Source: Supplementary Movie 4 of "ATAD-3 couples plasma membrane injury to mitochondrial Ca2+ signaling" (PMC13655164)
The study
The authors wound the epidermis of living, immobilised young adult C. elegans with a pulsed UV laser, a needle or ultrasound, film calcium inside the mitochondria, and test which mitochondrial proteins affect it.

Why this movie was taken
It shows an mcu-1(ju1154) deletion mutant, which lacks the pore-forming subunit of the mitochondrial calcium uniporter, given a large-scale laser wound (about 80% laser power, nominal wound diameter about 10 µm). Companion movies show the same wound in other genotypes, including wild type. The epidermis expresses mito::GCaMP5, a calcium sensor targeted to mitochondria (green, brighter when mitochondrial calcium rises). It is a single panel, filmed by spinning-disk confocal with a 100x objective. There are 244 frames, with no printed clock; the frame interval and the frame of wounding are not stated. The related analysis covers 2 min after wounding, but whether the movie spans exactly this is unsure. The white scale bar is unlabelled; it is probably 10 µm, as in the matching figure.

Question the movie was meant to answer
Does mitochondrial calcium change after a large laser wound when MCU-1 is absent, and if so when, where and how far?

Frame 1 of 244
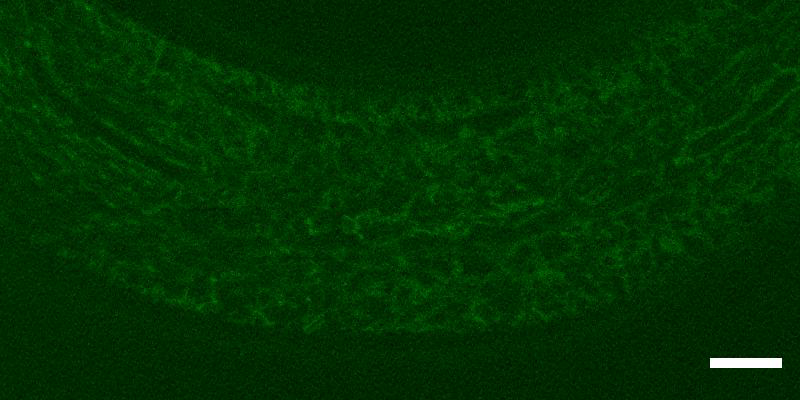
The epidermis of this worm is mostly one giant syncytium, hyp7, a thin layer under the cuticle whose shared cytoplasm lets calcium spread from a wound without crossing cell borders. Its mitochondria carry GCaMP5 and appear here as a branching tubular mesh, with longer parallel tubules toward both ends of the imaged stretch, probably where the epidermis thins over body-wall muscle, and short transverse elements along the body edges, perhaps ordered by the cuticle's circumferential ridges.

In wild-type worms, earlier work showed that epidermal damage raises cytosolic calcium through entry from outside, partly via the TRPM channel GTL-2, and release from internal stores through the IP3 receptor. Mitochondria then take up calcium through MCU-1, and the resulting mitochondrial ROS helps actin close the wound (PMC7855202). The record lists this animal as lacking MCU-1, and the film's caption calls uptake after a large wound delayed, so the expected picture is a quiet interval between the wound and any mitochondrial rise.

The tissue now looks intact and at rest: the network is continuous, with no hole or local flare, and the sensor is so dim that tubules emerge clearly only after brightening. That fits low matrix calcium, although one frame cannot separate low calcium from low sensor expression. Slightly brighter tubules near mid-body may simply lie in better focus.

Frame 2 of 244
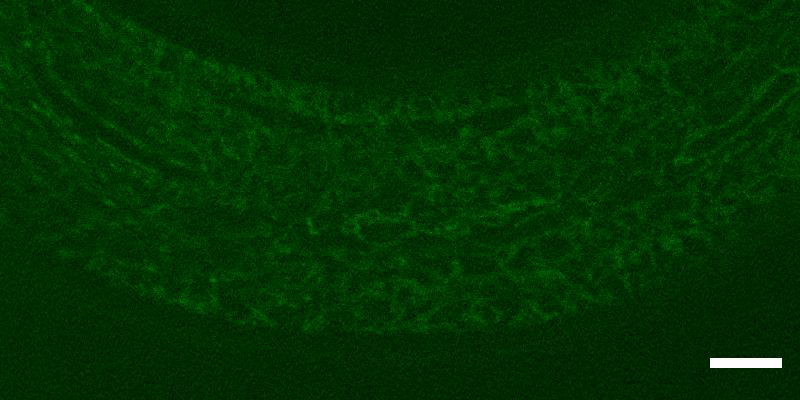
The epidermis stays at rest: no wound, local flare or spreading calcium signal has appeared, and the mitochondrial GCaMP5 signal is as dim as before. The same tubules persist in the same places, including the long parallel pair toward one end of the imaged stretch and the branched tubules near mid-body, so the network has neither fragmented nor been displaced. Some segments look slightly crisper or fainter, but these differences are scattered, with no centre from which a signal could be spreading, and are probably noise or a small focus shift rather than calcium entering individual mitochondria.

The two frames together give a short, steady baseline for this animal. Its matrix calcium is probably low and stable, and since the tubules barely move, a later rise at the wound could be told apart from mitochondria sliding in or out of view.

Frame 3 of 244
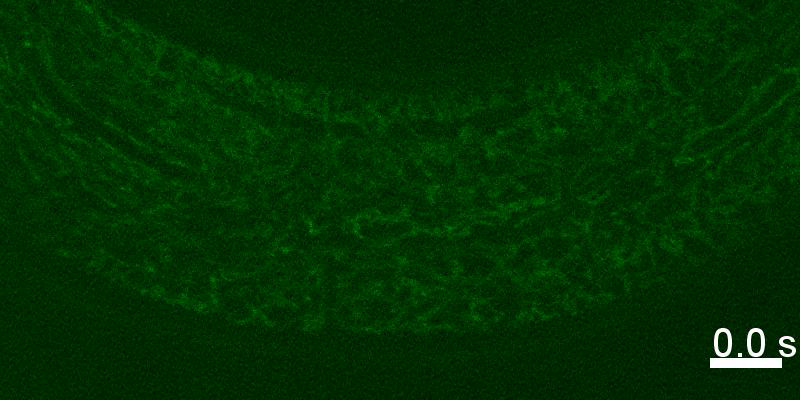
The epidermis has not visibly responded yet. The same branched mitochondria near mid-body and the same parallel tubules toward the ends keep their positions, and mito::GCaMP5 stays at its dim resting level, with only scattered, noise-sized differences. There is no hole, bleached patch, recoil of the network or local calcium rise.

What is new is a clock reading 0.0 s, which probably marks the laser pulse or the start of post-wound timing, so the first two frames are likely the pre-wound baseline. The clock alone does not show that the epidermis has been hit. If the pulse has already landed, its damage is not yet resolvable here and no detectable calcium has entered the matrix. If it is about to land, this is simply one more resting frame. The quiet sensor therefore cannot yet be credited to the loss of MCU-1, because nothing shows that cytosolic calcium has risen to challenge these mitochondria.

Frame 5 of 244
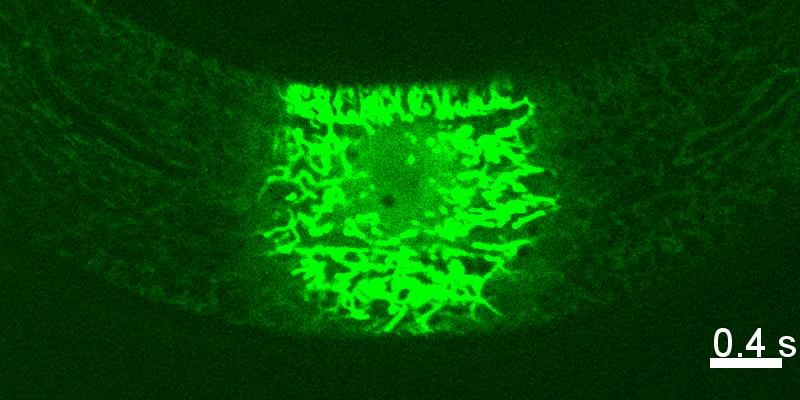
The epidermis has been wounded, and mitochondria around the wound fill with calcium within 0.2 s. From 0.2 to 0.4 s the zone in which most mitochondria are bright widens along the body from about 26 to 33 µm (if the bar is 10 µm) and reaches the far body edge. Newly recruited tubules keep their branched shape, arguing against simple bursting by the laser, although leaky inner membranes remain possible. A faint diffuse glow, probably sensor outside mitochondria reporting cytosolic calcium, spans about 49 µm, so uptake follows the cytosolic rise closely. mito::GCaMP5 saturates the display, so the size of the rise cannot be judged.

Such immediate uptake does not fit the delay that the caption describes for mcu-1 mutants. The companion film captioned as wild type shows an equally wide glow at 0.4 s but bright mitochondria almost only around the wound margin. The two recordings may have been exchanged, or this animal may be unusual, so the response cannot yet be credited to a route that bypasses MCU-1.

At the core, the network gives way to fragments in a diffuse haze, probably sensor spilled from ruptured mitochondria into calcium-rich cytoplasm. The larger of two dark spots fills in, perhaps a transient cavity; the smaller persists. The 0.0 s frame is the last before any visible response.

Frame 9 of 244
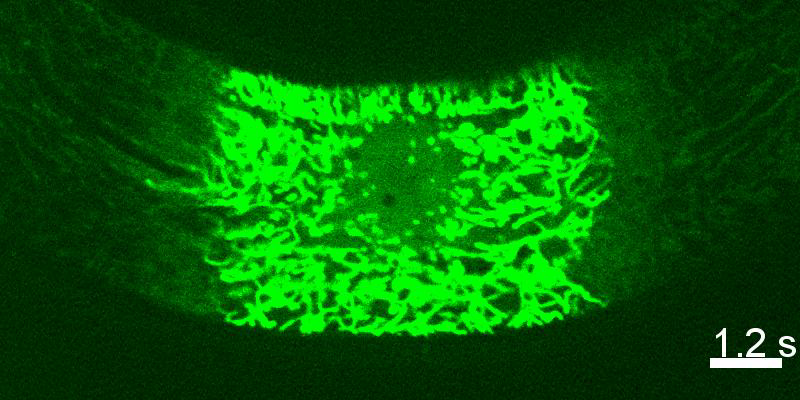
Calcium keeps entering mitochondria farther from the wound, so the response is spreading rather than confined to laser-damaged tissue. The zone in which most mitochondria are bright grows from about 33 to 52 µm along the body by 1.2 s, roughly symmetrically. Each front averages about 12 µm/s, well below the roughly 19 µm/s between 0.2 and 0.4 s. Slowing would fit calcium, or another wound signal, diffusing through hyp7's shared cytoplasm, though regenerative release could contribute. Whole tubules brighten in place, and a few light up ahead of their neighbours. The faint diffuse glow now runs about 11 µm ahead of the bright tubules on each side, so each mitochondrion probably responds shortly after cytosolic calcium rises around it. In the companion captioned as wild type this glow has spread just as far, yet its mitochondria beyond the wound margin mostly stay dim, so the two films differ in mitochondrial uptake more than in the cytosolic wave. Behind the front no tubule visibly dims, although saturation would hide partial loss.

In the core, remaining tubule ends break into rounded dots, consistent with swelling or fission of damaged mitochondria, and the mitochondria-poor area widens to about 14 µm. The haze fades, perhaps because spilled sensor disperses or leaks out. Intact tubular shape so far outside makes direct laser rupture an unlikely explanation there, but does not exclude permeability-pore opening.

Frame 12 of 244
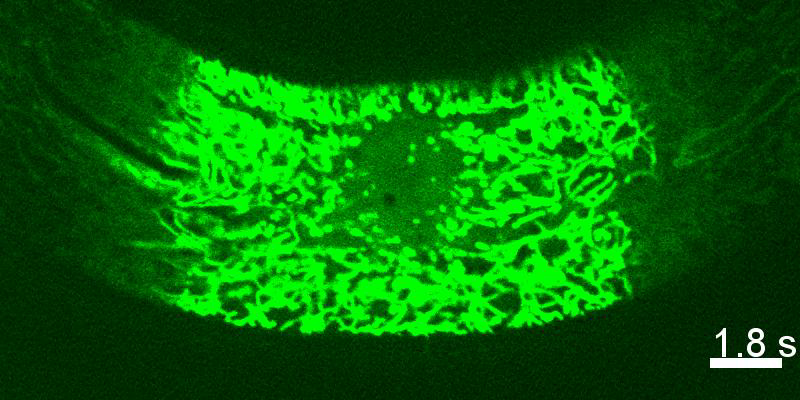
Mitochondria farther from the wound keep taking up calcium, and the front is now slowing slightly. The zone in which most are bright grows from about 52 to 63 µm along the body by 1.8 s, so each front averages about 9 µm/s. Such gradual slowing favours a diffusing signal over a constant-speed regenerative wave, though the reach seems large for buffered calcium alone; a more mobile messenger such as IP3, or local store release, may help carry it.

The edge is becoming ragged. Individual tubules go from dim to bright within 0.2-0.4 s, some lengthwise-running ones lighting up ahead of their neighbours, and at least one brightens progressively outward. Calcium may spread inside a continuous matrix, or the tubule may simply be reporting the passing cytosolic front. Fainter tubules beyond the edge also become clearer as the diffuse glow reaches them, suggesting a graded early rise rather than a strict threshold.

In the core, the surviving dots stay put and the haze fades a little further; the wound shows no sign of closing.

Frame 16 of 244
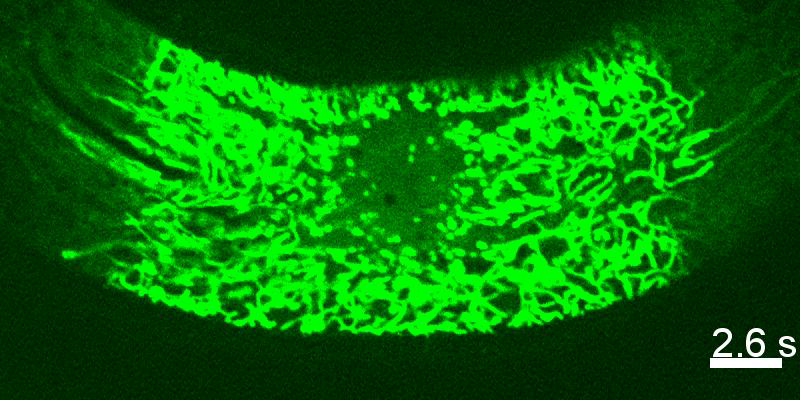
Mitochondria are still filling with calcium, now well beyond the wound. The zone in which most are bright grows from about 63 to 74 µm along the body by 2.6 s, so each front averages about 7 µm/s, down from about 9. That continued slowing is what a diffusing signal would give: the square of the distance travelled has so far grown in proportion to time. The edge is uneven, with some tubules well ahead of their neighbours, which local store release or simply the layout of the mitochondria could produce.

On one side, a hooked tubule that is faint at 2.0 s brightens at 2.2 s and saturates the display by 2.4 s, keeping its shape. This looks like rapid calcium entry into an intact organelle. On the other side, a thin tubule brightens strongly at its swollen far tip while its shaft stays fainter, so apparent outward filling need not mean transport through the matrix; thickness or focus may contribute.

No responding mitochondrion visibly dims. The core haze keeps fading, with no sign of closure.

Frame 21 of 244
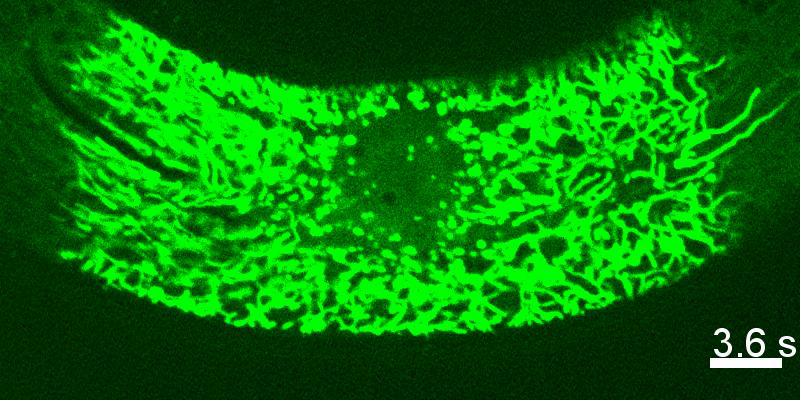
Mitochondria keep gaining calcium as the response reaches still more distant epidermis. The zone in which most are bright grows from about 74 to 88 µm along the body by 3.6 s, so the fronts average about 7 µm/s, near 8 on the side with the dense parallel tubules and nearer 6 on the other. The mean pace has barely changed since the previous interval, but diffusion would slow little over so short a window, so this cannot separate it from store-assisted spread.

On the opposite side, the limbs of a long hairpin tubule that were faint along their outer part brighten progressively outward, by roughly 8 µm. Because neighbouring separate tubules also light up in turn, a passing cytosolic front explains this at least as well as calcium moving inside a continuous matrix. The isolated swollen tip that responded early is now joined by the surrounding network, so it was probably an early or sensitive responder ahead of the front.

Mitochondria behind the front show no visible loss of calcium, within the limits of saturation. At the wound margin, however, more tubules round up into beads and the mitochondria-poor core widens to about 18 µm, so damage there is still progressing. The wound remains open.

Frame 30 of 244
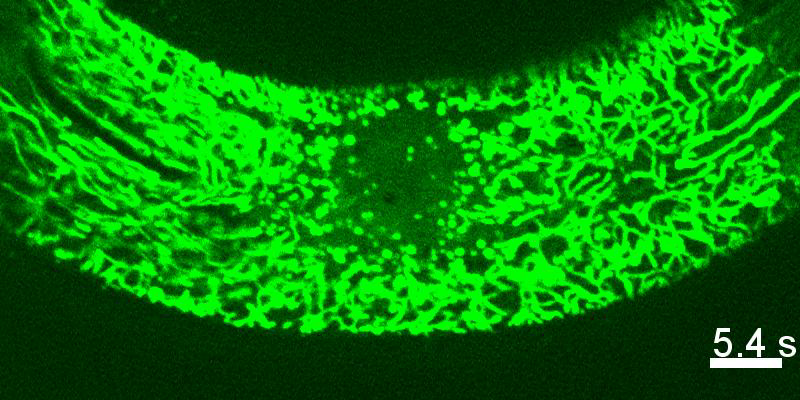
The calcium response now reaches mitochondria at both ends of the imaged epidermis: by 5.4 s most are bright over about 104 µm, with single tubules bright almost to the field limits. The fronts average about 4.6 µm/s, against about 7 before. The square of the distance travelled has grown almost in proportion to time since the wound, as expected if a diffusing signal sets the pace, though part of the front may have left the field and local release could still assist it.

Advance is patchy. On the side with the long paired tubules, a hairpin-shaped mitochondrion is faint at 4.0 s and bright to its tip by 4.8 s, then the edge there barely moves, while a fine mesh nearer the other body edge fills from about 4.4 to 5.4 s. Such gaps probably reflect where mitochondria lie as well as how far the signal has travelled. The newly filled organelles keep their tubular shape, so the calcium rise does not require fragmentation.

Mitochondria nearer the wound stay saturated, with no visible efflux. Those at its margin continue to round up into separate beads. The core's haze fades slightly, and nothing indicates closure.

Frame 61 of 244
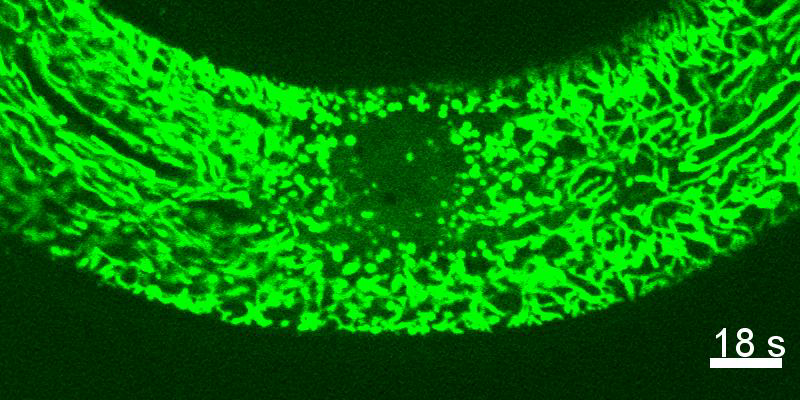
The mitochondrial response completes its spread early in this interval and then holds, so calcium has now entered mitochondria across essentially all the epidermis in view. At the end with the long paired tubules, thin mitochondria that were faint at 5.4 s are bright by 6.4 s and mostly saturated by 7.4 s, keeping their shape. The signal peaks near 7 s, after which there is no further front to follow, only a high plateau that falls by about 4% by 18 s. That small decline could be early calcium efflux, but bleaching or a focus shift would look similar.

Around the core, the border of rounded mitochondria widens as short tubules become beads; 15-25 µm from the wound centre, the network separates from about 18 to 32 pieces. This fits the wound-induced fragmentation known in this tissue, which depends on cytosolic calcium and MIRO-1 and still occurs in mcu-1 mutants (PMC7044169), so matrix overload need not be its cause. Farther out, equally saturated tubules still stay long. The mitochondria-poor core, now roughly 20 µm across, has not shrunk.

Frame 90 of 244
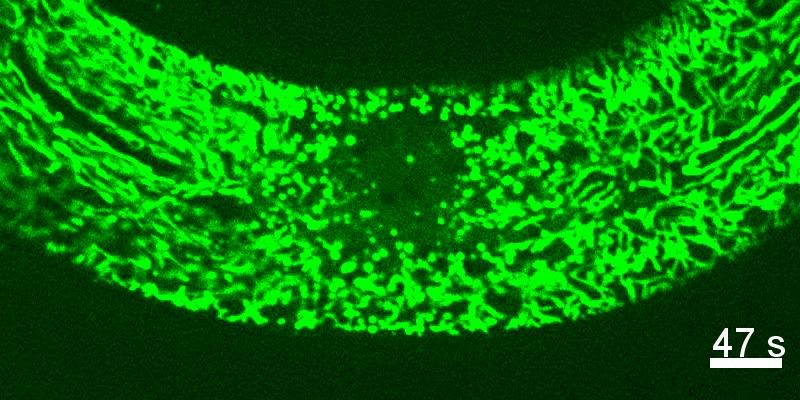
The mitochondria stay loaded with calcium from 18 to 47 s, so uptake is sustained as well as fast. Across the intact epidermis, mito::GCaMP5 declines only slightly and gradually, by about 4%: the saturated tubules look a little thinner and the gaps between them clearer. Slow efflux, perhaps through a mitochondrial sodium-calcium exchanger, could explain this, but so could bleaching or focus drift. No recovery front travels toward or away from the wound.

Fragmentation keeps spreading outward from the wound border. Tubules that were continuous at 18 s become strings of round beads, and the network 15-25 µm from the wound centre separates from about 32 to 49 pieces. Still farther out, branched and hooked tubules keep nearly the same shape although they are just as bright, so the amount of matrix calcium does not by itself decide which mitochondria break up; a signal graded from the wound, such as cytosolic calcium acting on MIRO-1, fits better.

The mitochondria-poor core stays about 20 µm across with its few dots in place; no mitochondria move in, but this marker cannot show whether membrane or actin is closing the wound.

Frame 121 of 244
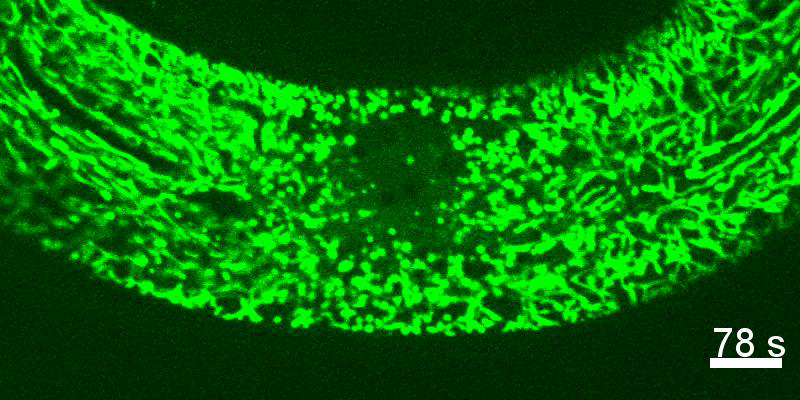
Mitochondria remain calcium-loaded from 47 to 78 s, with only a slow drift downward of about 5%. The change is gradual and has no moving boundary, so it could be weak calcium efflux, bleaching or focus drift. A plateau this long probably means either that cytosolic calcium stays high and uptake balances efflux, or that the matrix releases its load slowly. In earlier work, wound-induced calcium elevation in this epidermis can last at least an hour (PMC7855202), which favours the first. GCaMP5 cannot separate them here, because saturation may hide a substantial fall.

Rounding continues to spread away from the wound: the network 15-25 µm from the wound centre separates further, from about 49 to 67 pieces. At the ends of the field, the long hairpin and closely stacked tubules still hold together, so fragmentation is reaching mitochondria in order of distance from the wound rather than all that carry calcium.

In the core, the brightest remaining dot dims, perhaps as damaged mitochondria lose sensor or calcium. The mitochondria-poor zone stays about 20 µm across, with no repopulation.

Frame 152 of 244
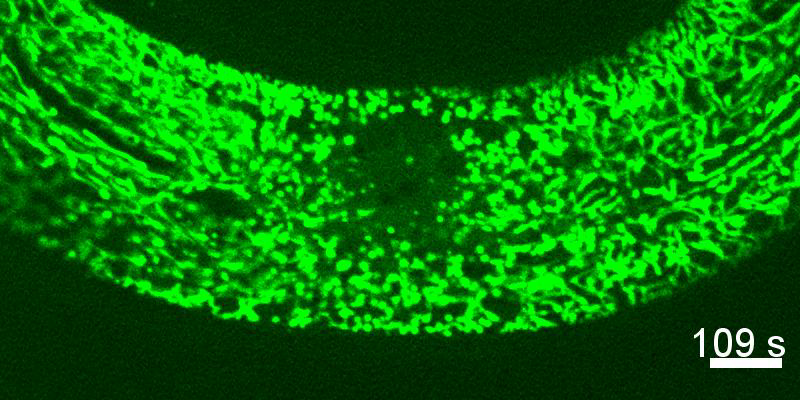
The mitochondrial calcium load persists to 109 s and is still drifting down only slowly, by about 2%. Most of the network still saturates mito::GCaMP5, and no clearing front or repeated calcium wave crosses the epidermis. Slow efflux, bleaching and focus drift all remain possible. Because the sensor is near its ceiling, the matrix could simply be tracking high cytosolic calcium rather than actively concentrating it.

Fragmentation now reaches mitochondria more than 40 µm from the wound. The limbs of the long hairpin tubule, continuous at the start of this interval except for slight necking, constrict at regular intervals and look like beads on a string by about 100 s, while a V-shaped tubule beside them stays intact and in focus. The constrictions therefore look like real remodelling rather than blur. They appear well over a minute after these mitochondria filled, so calcium entry alone does not break them at once; in other work this fragmentation spreads over 5-10 min and does not need DRP-1 (PMC7044169).

The rounded mitochondria around the wound stay put, the core's remaining dots fade slightly, and the depleted zone is still about 20 µm across. Repopulation has not begun.

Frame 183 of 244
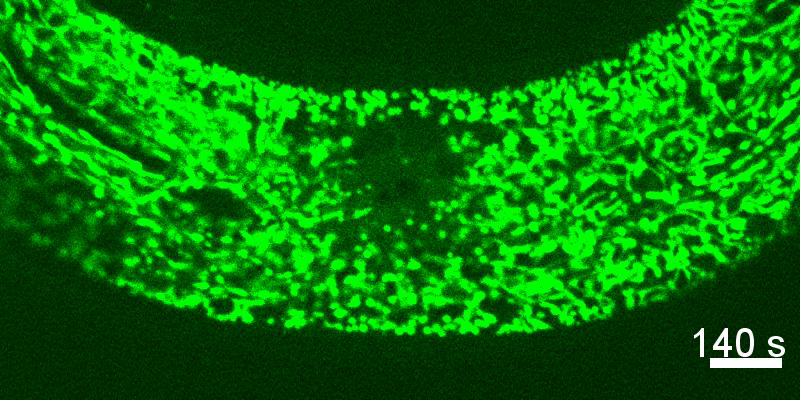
The mitochondria still hold their calcium load at 140 s, more than two minutes after wounding. Most of the network saturates mito::GCaMP5, with no clearing front or second wave. A small uniform brightening of about 7% near 112-114 s is probably an imaging change such as refocusing, because two companion large-wound films begin to brighten in the same frame. The matrix may be tracking persistently high cytosolic calcium, or releasing its load slowly.

At the end with the long hairpin tubules, the beaded limbs come apart into short rods and round dots. They were already constricting while the focus was steady, so progressive fission or pearling of these mitochondria is the likeliest reading. The focal plane also shifts here: new threads and dots appear nearby, and the mesh at the opposite end blurs, so not every new round profile is a fragment.

Around the wound, rounded mitochondria look more closely joined in places, but fusion cannot be separated from depth overlap. The core's central dot fades further, and the depleted zone stays about 20 µm across, without repopulation.

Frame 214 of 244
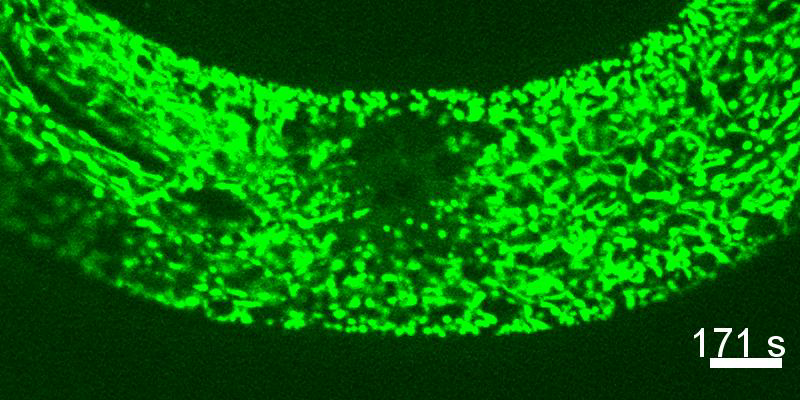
The mitochondria remain loaded with calcium from 140 to 171 s, with no recovery front or second wave, so entry is still not followed by visible clearance. The signal falls by only about 5%, but most tubules still saturate mito::GCaMP5, which means larger efflux could go unseen.

At the end with the long hairpin tubules, mitochondria are now mostly short rods and dots, consistent with fragmentation having passed through this region. Nearby, the ring-like group loses definition in its inner dots, while thin threads beside a star-shaped mitochondrion give way to a clearer loop. These last changes come with small focus steps and with blurring of tubules across the wound, so depth shift or tissue tilt explains them at least as well as remodelling.

The core's central dot has almost disappeared, probably through sensor loss, bleaching or defocus. The depleted zone is still at least 20 µm across, with no repopulation.

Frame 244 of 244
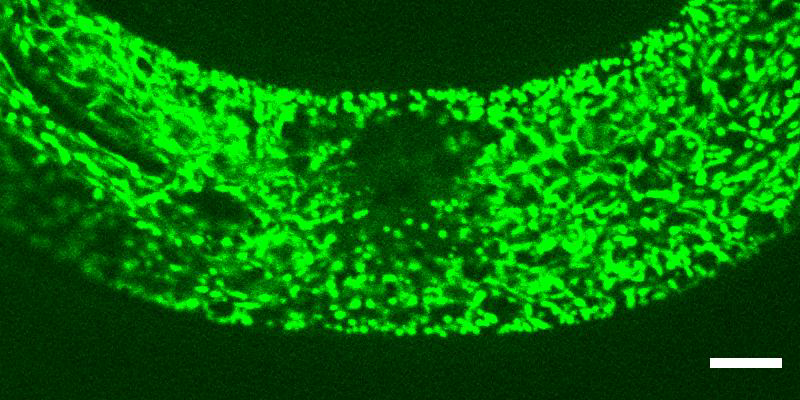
The mitochondria still hold their calcium load when recording ends, about 201 s after the clock started (extrapolated from 196 s five frames earlier). The signal is roughly a fifth below its early peak, with most tubules still saturating mito::GCaMP5 and no clearing front or second wave. The short rods, dots and loop beside the star-shaped mitochondrion keep their form, so fragmentation there has largely run its course. The depleted core, at least 20 µm across, has not been repopulated.

Overall, a large wound in this animal evokes a mitochondrial signal that starts at the wound within 0.2 s, crosses the epidermis in view within about 8 s and persists for more than three minutes. There is no delay, although the caption describes delayed uptake in mcu-1 mutants. The companion captioned as wild type is the one that shows a delay, as does the emre-1 film, so the mcu-1 and wild-type recordings may have been exchanged. If this is wild type, the rapid filling is what MCU-1 would provide. If it is truly mcu-1, calcium entered by another route, perhaps a reversed exchanger or a leakier inner membrane. GCaMP5 is also pH-sensitive, so matrix alkalinisation could contribute.

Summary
The epidermal syncytium hyp7 lets a wound signal spread through shared cytoplasm, and its mitochondria carry mito::GCaMP5 in the matrix. At rest the network is dim and continuous. By 0.2 s, mitochondria around the wound brighten, while those at its core break up. The zone in which most mitochondria are bright spans about 52 µm of body length by 1.2 s, 88 µm by 3.6 s, 104 µm by 5.4 s, and all epidermis in view by about 8 s. Each front slows from about 19 to under 5 µm/s, with distance squared growing in proportion to time, which fits diffusion, perhaps helped by local calcium release. The signal then stays high to the end, about 201 s (extrapolated), falling roughly a fifth from its peak.

Tubules keep their shape as they fill, but from the first seconds mitochondria at the wound margin round into beads. This fragmentation spreads outward throughout, reaching tubules more than 40 µm away by about 100 s. The depleted core widens to about 20 µm and is not repopulated.

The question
The film shows when, where and how far mitochondrial calcium changes, but not securely what happens without MCU-1. Frames 1-3 show the dim baseline, frames 4-5 (0.2-0.4 s) the onset, frames 9-35 the spread, and frames 61-244 persistence without a clearing front. The response leaves the field, and saturation hides its size.

The paper's caption describes delayed uptake in mcu-1 mutants. Here there is no delay: half of the maximum rise is reached by about 1 s. In the companion captioned as wild type, mitochondria beyond the wound margin stay mostly dim for over a minute and half of the rise is reached only near 112 s, much like the emre-1 film (about 119 s). These two recordings may therefore have been exchanged, which would make this the wild-type response. A correctly labelled but unusual animal cannot be excluded. Until the genotype is confirmed, the film is not evidence for a fast route that bypasses MCU-1.

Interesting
1. A faint diffuse glow, probably sensor outside mitochondria reporting cytosolic calcium, runs about 9-13 µm ahead of the bright mitochondria (frames 7-16). It spreads as fast in the companion captioned as wild type, where mitochondria stay dim. The two films thus differ mainly in how readily mitochondria follow the cytosolic wave. I am confident of the difference, less of the genotypes. Test by confirming both recordings' genotypes and imaging cytosolic and matrix sensors together.

2. Mitochondria fragment progressively outward (frames 30, 61, 121, 152, 183). Matrix overload need not be the cause: beads also spread in the companion micu-3 film, where mitochondrial calcium does not visibly rise, and in earlier work wound-induced fragmentation needs GTL-2-dependent cytosolic calcium and MIRO-1 but neither MCU-1 nor DRP-1 (PMC7044169). I am confident of the beading, less so of every late profile, because focus shifts after about 112 s. Test with a calcium-insensitive matrix marker, z-stacks, and miro-1 and gtl-2 mutants.

3. The matrix signal persists over three minutes without visible recovery. Wound-induced calcium elevation in this tissue can last at least an hour (PMC7855202), so the matrix may be following the cytosol; slow efflux is the alternative. Saturation hides partial loss, and pH may contribute. Test with a low-affinity matrix sensor, cytosolic and pH sensors, and loss of mitochondrial sodium-calcium exchangers.

